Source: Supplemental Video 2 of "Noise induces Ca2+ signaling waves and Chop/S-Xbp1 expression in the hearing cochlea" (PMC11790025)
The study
The authors image live calcium in hair cells or supporting cells of cochleae from neonatal and mature-hearing mice, and measure stress-pathway gene expression after noise exposure, to study how noise damages hearing.

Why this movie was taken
It is part of validating the calcium reporter in neonatal tissue, without noise. A cultured cochlea (P3-P5, middle turn) from a Myo15Cre-GCaMP6f mouse is filmed by line-scanning confocal microscopy with a 60x objective. Green is GCaMP6f, a cytosolic calcium indicator (brighter when calcium rises), expressed in hair cells with scant off-target labelling. Single panel; printed labels: IS, inner sulcus; IHC, inner hair cells; OHC, outer hair cells; OS, outer sulcus. According to the legend, 1 µM ATP is added to the bath at t = 88 s; it is not washed out. Frames are 2 s apart; the printed clock runs from 0 to 184 s, an excerpt of a 600 s recording. The file contains repeated frames. Scale bar 20 µm.

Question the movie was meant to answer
What calcium activity, if any, do neonatal hair cells show before and after ATP is added, and does it differ between cell types?

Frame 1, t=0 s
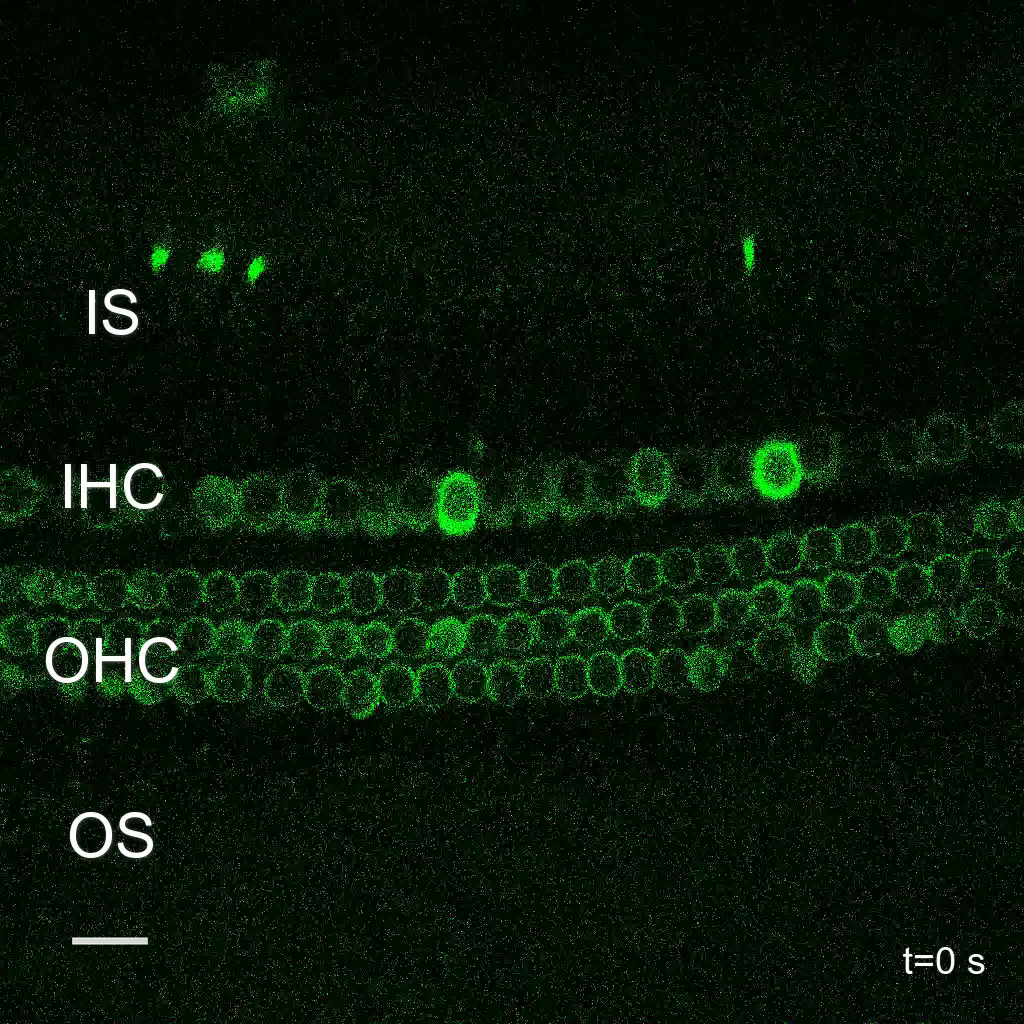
The system is the immature organ of Corti, with one row of inner hair cells (IHCs), which will carry sound signals to the auditory nerve, and three rows of outer hair cells (OHCs), the future amplifiers. Mice this young cannot yet hear. In other work at this age, hair cells fire spontaneous calcium action potentials through Cav1.3 channels. ATP released by neighbouring supporting cells modulates this firing: purinergic signalling makes those cells shed potassium, which depolarises IHCs, and hair cells also carry ATP receptors. The firing is thought to help refine auditory circuits. Bath ATP at 88 s will test how each hair cell type responds. Supporting cells, largely unlabelled, could act unseen.

No ATP has been added yet. Most hair cells are dim, consistent with low resting calcium, and appear as rings because the cytosolic reporter fills a thin rim around a dark centre, probably the nucleus. Two separated IHCs shine far above their neighbours. They may be caught in a calcium rise, or may be persistently calcium-loaded or express more reporter; one frame cannot decide. A few OHCs look filled, perhaps because they are sectioned off the nucleus. The small bright bodies in the inner sulcus lie outside the hair cell rows, so they are probably off-target expression.

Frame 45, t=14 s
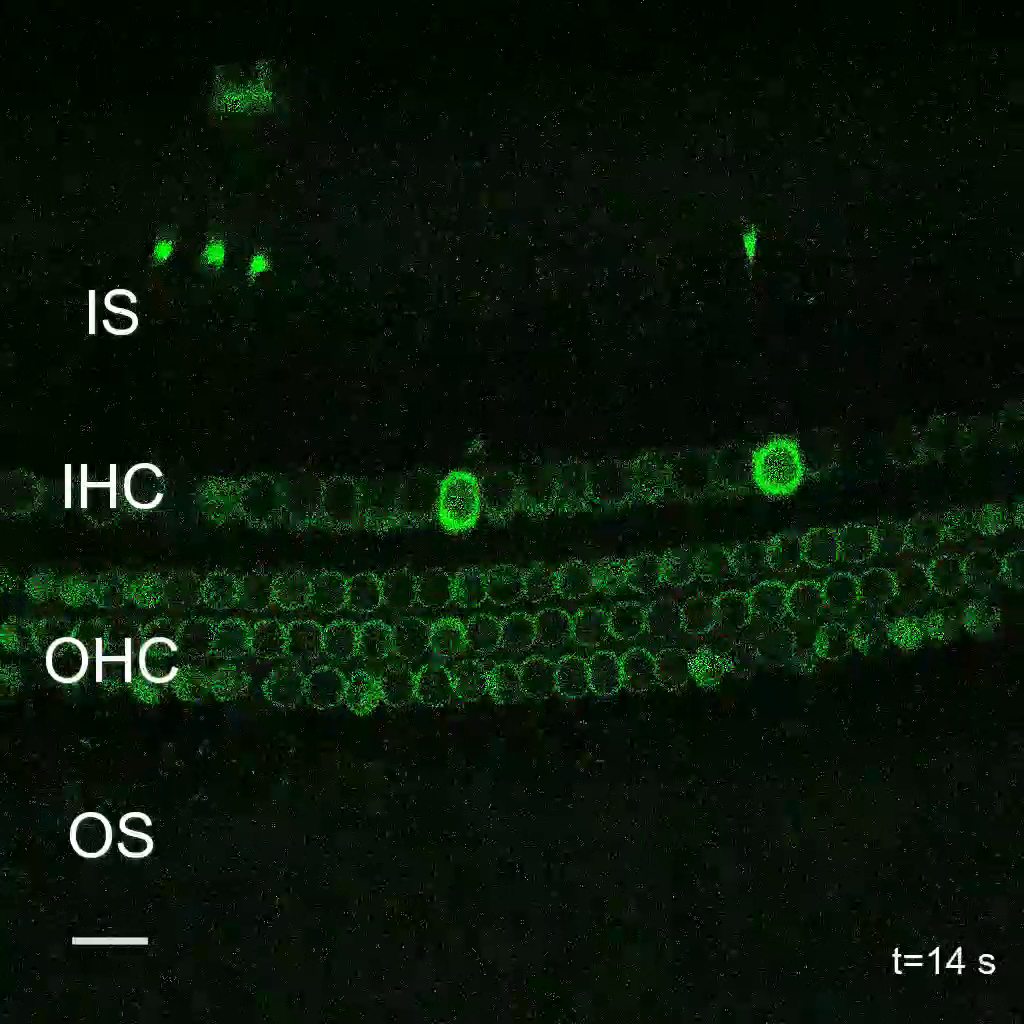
Before any ATP, one IHC is probably showing spontaneous calcium activity. The cell between the two brightest IHCs starts with a clear rim, dims over the next few seconds, brightens again at 8 s, then fades back to near its neighbours' level by 14 s. Its neighbours do not brighten with it, which argues against a change in focus or illumination. The likely source is a burst of calcium action potentials through Cav1.3 channels, with pumps and buffers then clearing the calcium. At one frame every 2 s, single spikes would be blurred together.

The two brightest IHCs stay bright throughout, so a brief transient no longer explains them. Sustained calcium loading, perhaps from damage, or high reporter expression is more likely.

The OHCs show no clear coordinated rise. Some rims look more filled, and one filled cell in the middle row looks more ring-like, but slight tissue drift and compression could explain both. The off-target cells in the inner sulcus stay steadily bright.

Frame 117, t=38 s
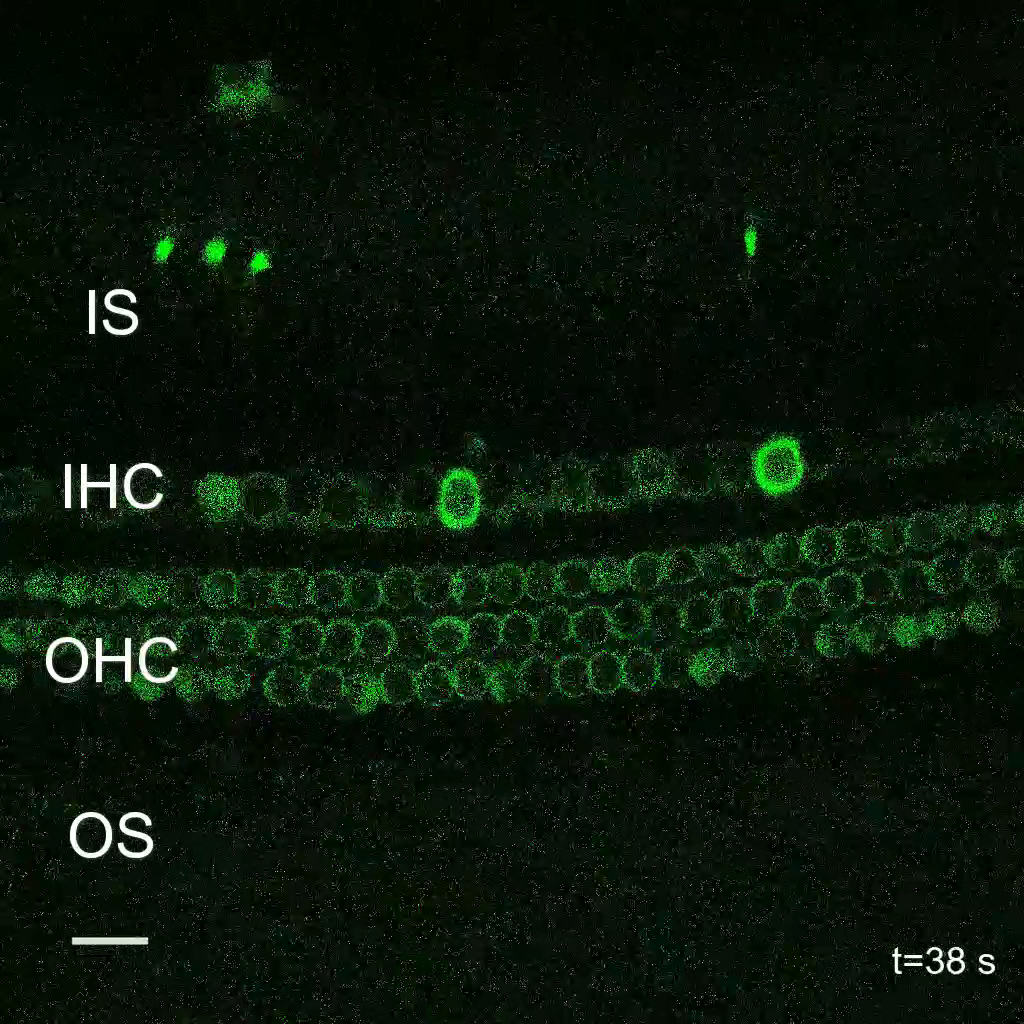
Spontaneous calcium activity continues without added ATP and now involves several IHCs. The third IHC from the left end of the unbroken row nearly doubles its signal at 16, 20 and 26 s, and has fallen back by the next frame each time. An IHC between the two brightest cells brightens at 20 s, and the second IHC from the left end at 22 s. Such brief rises fit short bursts of Cav1.3 action potentials, although one frame every 2 s cannot separate spikes.

The IHC at the left end, already about twice as bright as its neighbours, climbs further from 22 s, stays roughly two-thirds above its earlier level at 24-30 s and is still partly raised at 38 s. Repeated bursts adding calcium faster than pumps clear it would explain this longer rise.

The rises cluster loosely around 20-26 s, so a shared drive is possible. In other work, supporting cells acting through P2RY1 receptors synchronise neighbouring IHCs, and blocking P2RY1 leaves uncorrelated firing (PMC7015667), but supporting cells are unlabelled here and chance remains possible. The recurrently active IHC between the two brightest cells also brightens modestly at 22 and 30 s.

The OHC rows show no clear rise beyond flicker, and the two brightest IHCs stay steadily bright.

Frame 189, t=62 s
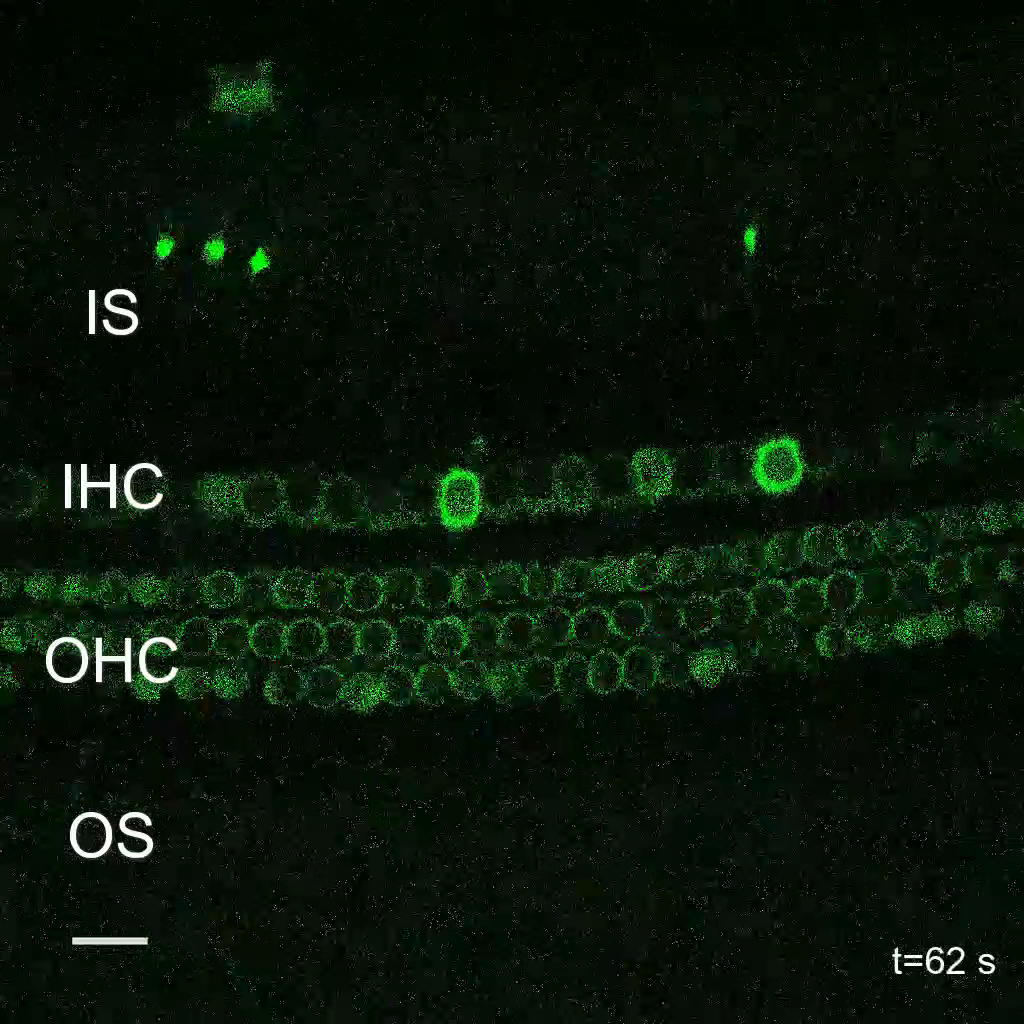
Still without added ATP, one IHC keeps firing spontaneously while another recovers. The IHC at the left end drops by about 42 s to its starting level, which is still about twice its neighbours', perhaps because more cytoplasm lies in the section. Its earlier rise was therefore a reversible event, not lasting calcium loading, and pumps and buffers probably cleared the calcium once the drive eased.

The IHC between the two brightest cells is faint at 42-46 s, brightens modestly at 50 s, dips at 54 s, is strongest at 56-58 s with signal across its whole profile, and is fading by 62 s. This strengthens the case for recurrent activity, probably repeated bursts of Cav1.3 action potentials. Its immediate neighbours do not rise to match, so the drive is probably intrinsic or very local, rather than a broad potassium wave.

The OHCs show no distinct transients beyond flicker, and the two brightest IHCs remain steady.

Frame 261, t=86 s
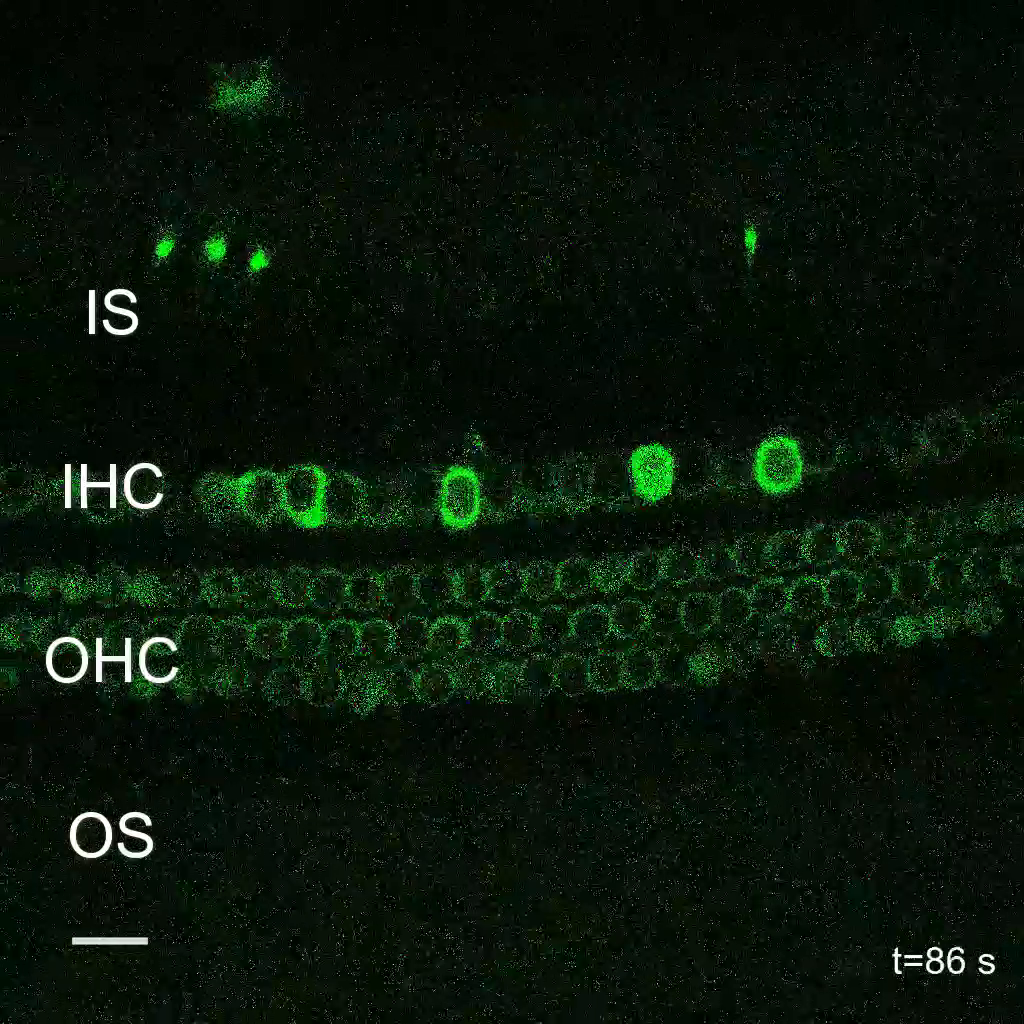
Several IHCs raise calcium together at the end of this interval, just before the stated ATP addition at 88 s. Until 84 s, activity stayed modest and brief: the recurrent IHC between the two brightest cells rose at 70 s and again at 76 s, the left-end IHC also rose at 76 s, the second from the left slightly at 66-68 s, and the third at 78 s. By 86 s the recurrent IHC is brighter than at any earlier time, and the second and third IHCs from the left are strongly bright too. The third carries a wedge of bright cytoplasm on the side facing the OHCs.

The rise occurs between 84 and 86 s, which fits Cav1.3 action potential bursts. Dim IHCs lie between the active sites, and the left-end cell hardly changes, so a uniform focus or illumination change is unlikely. The coincidence could be chance or a shared drive, such as potassium from unlabelled supporting cells. By the clock this is spontaneous, but with ATP only 2 s away, a small timing error or disturbance from the addition cannot be excluded.

OHCs show no matching rise; their signal dips by about 8% at 86 s, perhaps a slight focus change. The two persistently bright IHCs barely change.

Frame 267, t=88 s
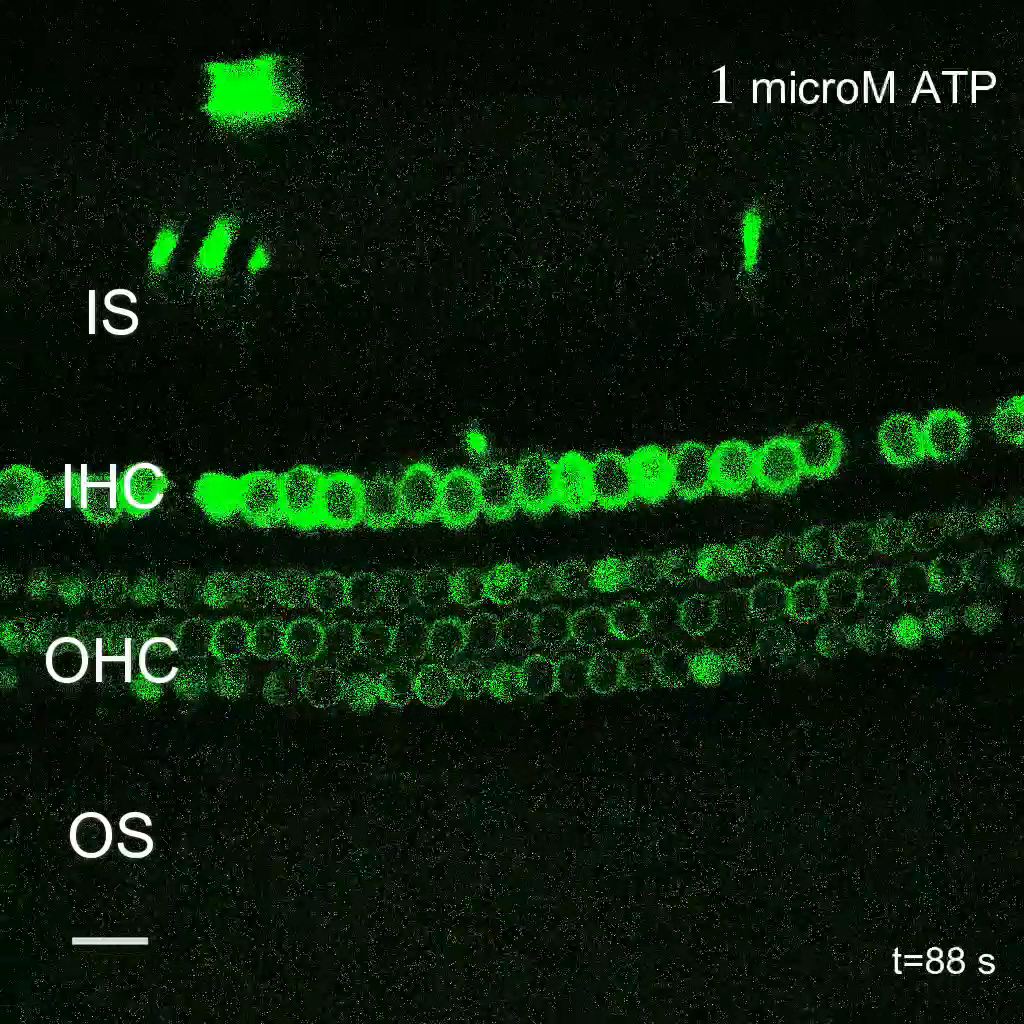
ATP addition coincides with calcium rising in nearly every visible IHC. Where only scattered cells fired at 86 s, almost the whole row shines at 88 s, with a few profiles weaker. A shared drive now replaces separate schedules: ATP probably depolarises IHCs through P2X receptors and opens Cav1.3 channels, while P2Y-driven store release or potassium shed by supporting cells could add to it. The two persistently bright IHCs are the exception, rising little or not at all.

OHCs have begun to respond, but much less. About half brighten by more than 30%, including most of the row nearest the IHCs, and the rest change little. They may respond more slowly, or have weaker calcium entry, stronger buffering or less reporter.

Most inner sulcus off-target cells also brighten and look larger, so they too probably sense ATP. The right-hand persistently bright IHC no longer outshines its neighbours, which favours earlier calcium loading over extra reporter, unless signals are saturated.

The tissue has moved by less than about 0.3 µm, so sideways movement cannot explain the response, but one frame cannot give the true onset speed.

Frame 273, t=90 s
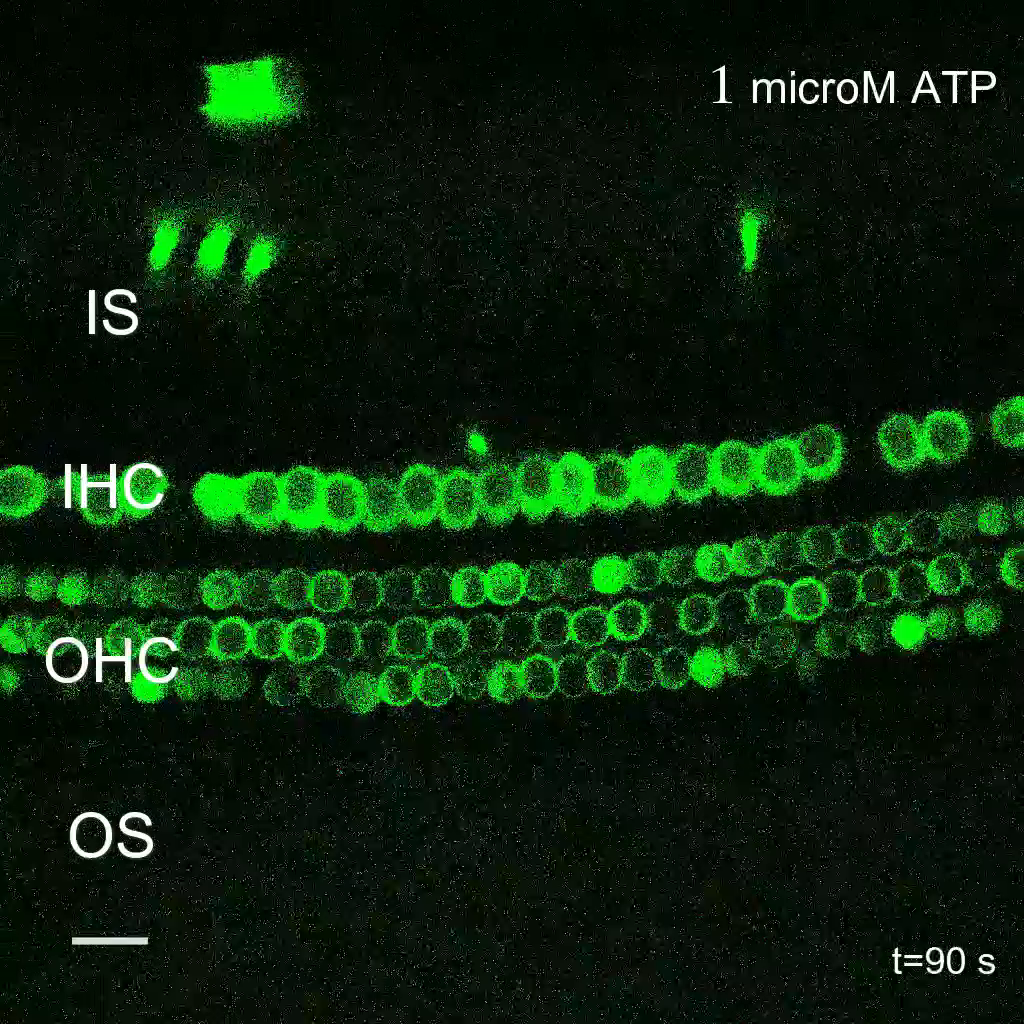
The OHC response now becomes strong, about one frame behind the IHCs. By 90 s roughly 60% of OHCs across the three rows exceed 1.6 times their earlier signal, against about one in eight at 88 s, while the IHC row was already near its highest level then. Others between them stay dim, so a general gain in illumination is unlikely.

ATP probably opens P2X channels on OHCs and the depolarisation recruits voltage-gated calcium entry. In other work on slightly younger OHCs, the calcium response to ATP needed Cav1.3 channels and was blocked by P2 antagonists (PMC6484507), which makes store release a less likely main source. The lag could reflect slower ATP access, weaker depolarisation or stronger calcium buffering. The patchwork suggests that individual OHCs differ in receptors, buffering or reporter level, although depth of section contributes.

IHC calcium stays high along the row, with a few cells still weaker; near-saturated signals may hide further rises. One off-target inner sulcus cell, previously the smallest of its cluster, brightens over a larger area, so it too probably responds to ATP.

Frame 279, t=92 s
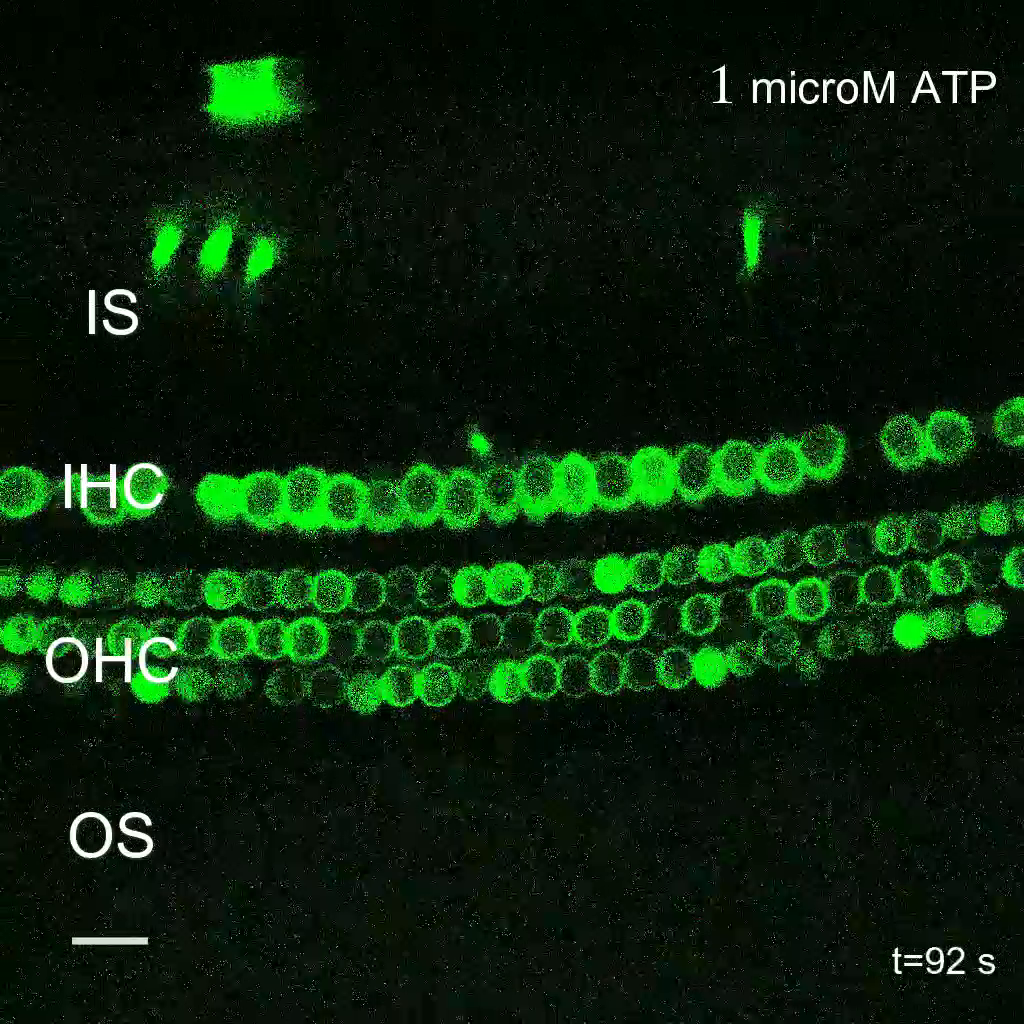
The OHC response is still building while the IHC response has peaked, so the two cell types are now in different phases. Over these 2 s, more OHCs in all three rows gain brighter rims or fuller profiles, and several toward the right end that were faint at 90 s now stand out. The middle row is the least advanced. Others stay dim, so the cells are not rising in step. The slower recruitment probably reflects OHCs reaching the threshold for Cav1.3-driven entry at different times after P2X channels open, working against strong buffering; uneven ATP access could add to it.

IHC calcium remains high but has slipped by about 5% from its level at 90 s, most clearly in some cells toward the right. This could be early clearance or receptor desensitisation, although the tissue begins to shift along the row at this moment, so part of it may be a change in section. The inner sulcus cells stay bright without a clear further rise.

